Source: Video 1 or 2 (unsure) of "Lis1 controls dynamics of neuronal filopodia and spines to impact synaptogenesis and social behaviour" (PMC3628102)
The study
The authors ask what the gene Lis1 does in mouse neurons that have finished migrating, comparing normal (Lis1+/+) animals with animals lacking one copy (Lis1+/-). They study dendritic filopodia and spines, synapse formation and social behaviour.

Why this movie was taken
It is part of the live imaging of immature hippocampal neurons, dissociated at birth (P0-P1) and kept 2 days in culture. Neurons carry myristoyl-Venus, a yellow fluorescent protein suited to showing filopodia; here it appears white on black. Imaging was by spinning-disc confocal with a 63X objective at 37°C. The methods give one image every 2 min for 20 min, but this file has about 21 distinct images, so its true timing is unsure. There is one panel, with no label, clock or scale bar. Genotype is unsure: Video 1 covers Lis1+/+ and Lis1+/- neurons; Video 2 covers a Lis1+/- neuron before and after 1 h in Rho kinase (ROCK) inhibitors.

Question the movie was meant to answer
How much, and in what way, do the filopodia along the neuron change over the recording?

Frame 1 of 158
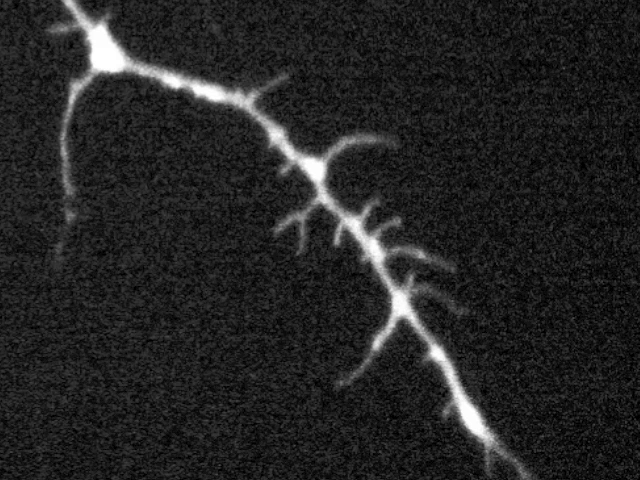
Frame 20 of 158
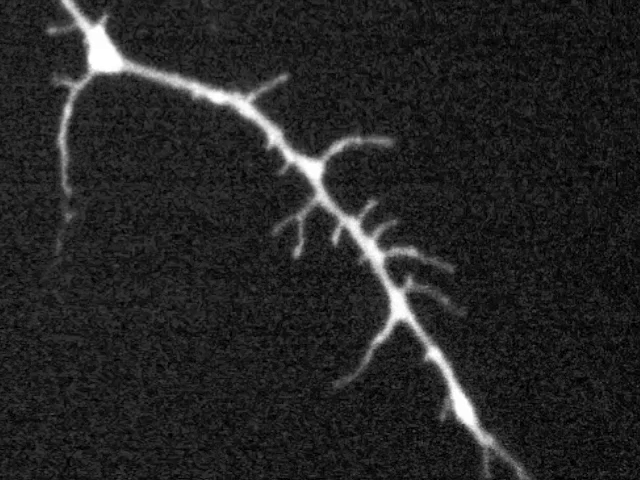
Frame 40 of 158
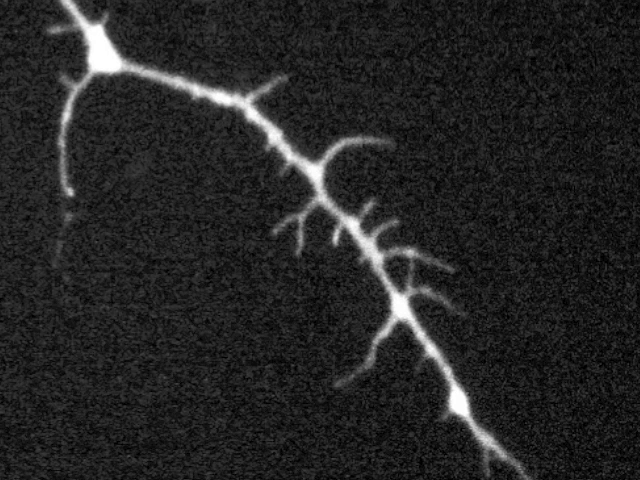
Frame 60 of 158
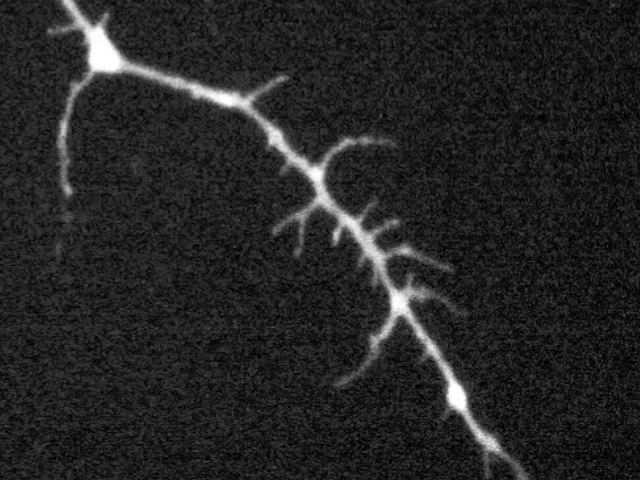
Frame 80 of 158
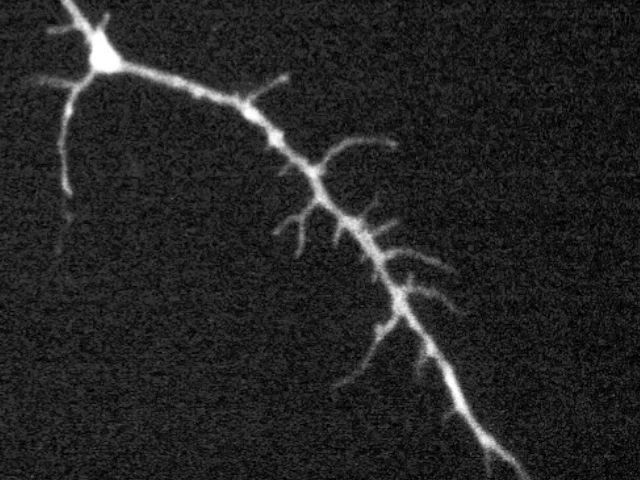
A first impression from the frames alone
Two membrane packets appear to move toward each other, one outward and one inward, on the same neurite. Seen: the proximal thickening lies between the junction and the upper side process at frame 1. It sits just proximal to that process at 20 to 75, just beyond it at 80, and farther out at 100 to 140. The distal swelling shifts stepwise toward the junction from 1 to 75, then elongates at 80 and disperses. The compact swelling present at 120 lies at a different place, the distal branch point, which already carried a small swelling at 80. The late swelling may therefore be a new accumulation and not the old one reversing. Known: young dendrites can have mixed microtubule polarity, Lis1 regulates dynein, and outward actin waves can widen the shafts of young hippocampal neurons. Inference: opposed motor-driven traffic, or an outward wave plus a separate inward packet. With eight images, object identity is not secure.

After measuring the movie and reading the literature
One neurite bulge slides inward, then breaks up
In one young mouse neuron, one bright bulge on a neurite slid slowly toward the neuron's branching junction over four images and then broke up, while a second thickening that seemed to travel outward did not pass a tracking test.

The claim was that two membrane packets move toward each other along a young neurite. Only half survives: one of two features, in one neurite of one cell, over three steps. The outward feature failed the tracking test, and the tests needed for a mechanism (cytoskeletal or organelle markers, fast frames, z-stacks, inhibitors) cannot be run here.

The file holds eight different images. After straightening the neurite, I scanned 49 windows for three successive same-direction shifts with high correlation. Only the distal bulge passed; the scan found a synthetic mover and nothing in a static stack. The distal bulge's peak goes from 529 to 505 px, shifting 11, 7 and 6 px inward with correlations of 0.95-0.99. Clipping is not the cause, as outline width alone gives 9, 7 and 6 px. But its outer edge retreats 30 px while its inner edge advances 16 and stands still for one step, so compaction contributes. Nearby features are not perfectly still: the branch point wobbles by 4 px and two other sites by 7-8 px.

At image 5 the bulge stretches and dims. Signal later appears both inward and outward, so its fate is unknown. The late swelling lies about 50 px farther out, where a weak one already existed. The first reader was right to doubt that it was the old bulge.

The proximal thickening runs outward only in images 4-7. Earlier, several lumps compete and correlations are 0.30-0.75. It ends at a varicosity present throughout, so local brightening may explain much of it.

Bleaching is strong. A side neurite keeps its width, but the shaft narrows, so height change is not fully excluded. None of three other movies shows a clear mover, but their saturated shafts make that weak evidence.

My best guess, at about 45%, is slow cytoskeletal or contractile redistribution, like the shaft-widening waves known at this age. Against it, those waves run nearly exclusively outward. The nearest paper opened reports inward actin waves in 14 of 25 neurons after drug at the soma and 1 of 19 controls; fly dendrites carry actin blobs both ways. Motor-hauled packets remain possible but lack support.

The passages, Figure 2 and Sup. Fig. 2 of the source paper deal with filopodia only. Sup. Fig. 2A suggests sd3 is the normal cell and this one its Lis1+/- partner, but this is inferred, and no Lis1 effect can be judged. What is left as new is one inward swelling, seen with a membrane marker: a single case of a known kind.

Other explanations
(1) Asymmetric fading/compaction without true transport, bulges brightening at standing varicosities, about 30%: FOR, outer edge retreats 30 px and inner advances 16; inner edge still t2-t3; 182 and 555 end as bright standing sites; the proximal track failed. AGAINST, the shift persists with clipping and outline-only tests. For the proximal feature this is the leading reading, with an outward wave at t4-t6 not excluded.
(2) Opposed motor-hauled membrane packets (the first reader's idea), about 10%: FOR, motor traffic in both directions is possible in young neurites (general knowledge). AGAINST, only one mover secured, it changes shape and disperses; no marker.
(3) Tension, beading or light stress, about 10%: FOR, shaft thins and beads late with strong bleaching. AGAINST, shift starts at the first step; filopodia do not collapse and a sprout appears at t8.
(4) Height or focus change, about 5%: FOR, no z data, shaft width falls. AGAINST, left-neurite width steady.
(5) Lis1/dynein effect: untestable here, one unlabelled cell.

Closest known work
Nearest, opened: PMC13538037, inward (retrograde) actin waves in neurites in 14 of 25 neurons after somatic ARP2/3 inhibition but 1 of 19 solvent controls; same direction, but actin waves, mostly after drug. Opened: PMC4805541, shaft-widening waves seen with a membrane marker at DIV2, nearly exclusively outward. Opened: PMC5741660, waves flare the membrane, 2-3 um/min, mainly outward. Opened: PMC6168249, F-actin blobs moving both ways and splitting in fly dendrites; actin marker, in vivo. Opened: PMC5372798, membrane-attached beads move inward (data not shown). Opened: PMC12457675, keyword hits in its references only. Abstract only: PMC9635824, dynein-fuelled retrograde microtubule flow. Left as new: one example, by membrane marker, of an inward shaft swelling in a neurite with no drug recorded.

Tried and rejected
Two opposed packets: rejected as a finding, since only 1 of 2 passed the scan. First trace ran into two side branches and was redrawn. A single early proximal track and any continuation of the distal bulge beyond t5 were rejected as ambiguous. Saturation as the cause of the distal shift was tested and rejected. Stage drift rejected. Absolute speed not claimed. The background's count of 21 images rejected: there are 8.

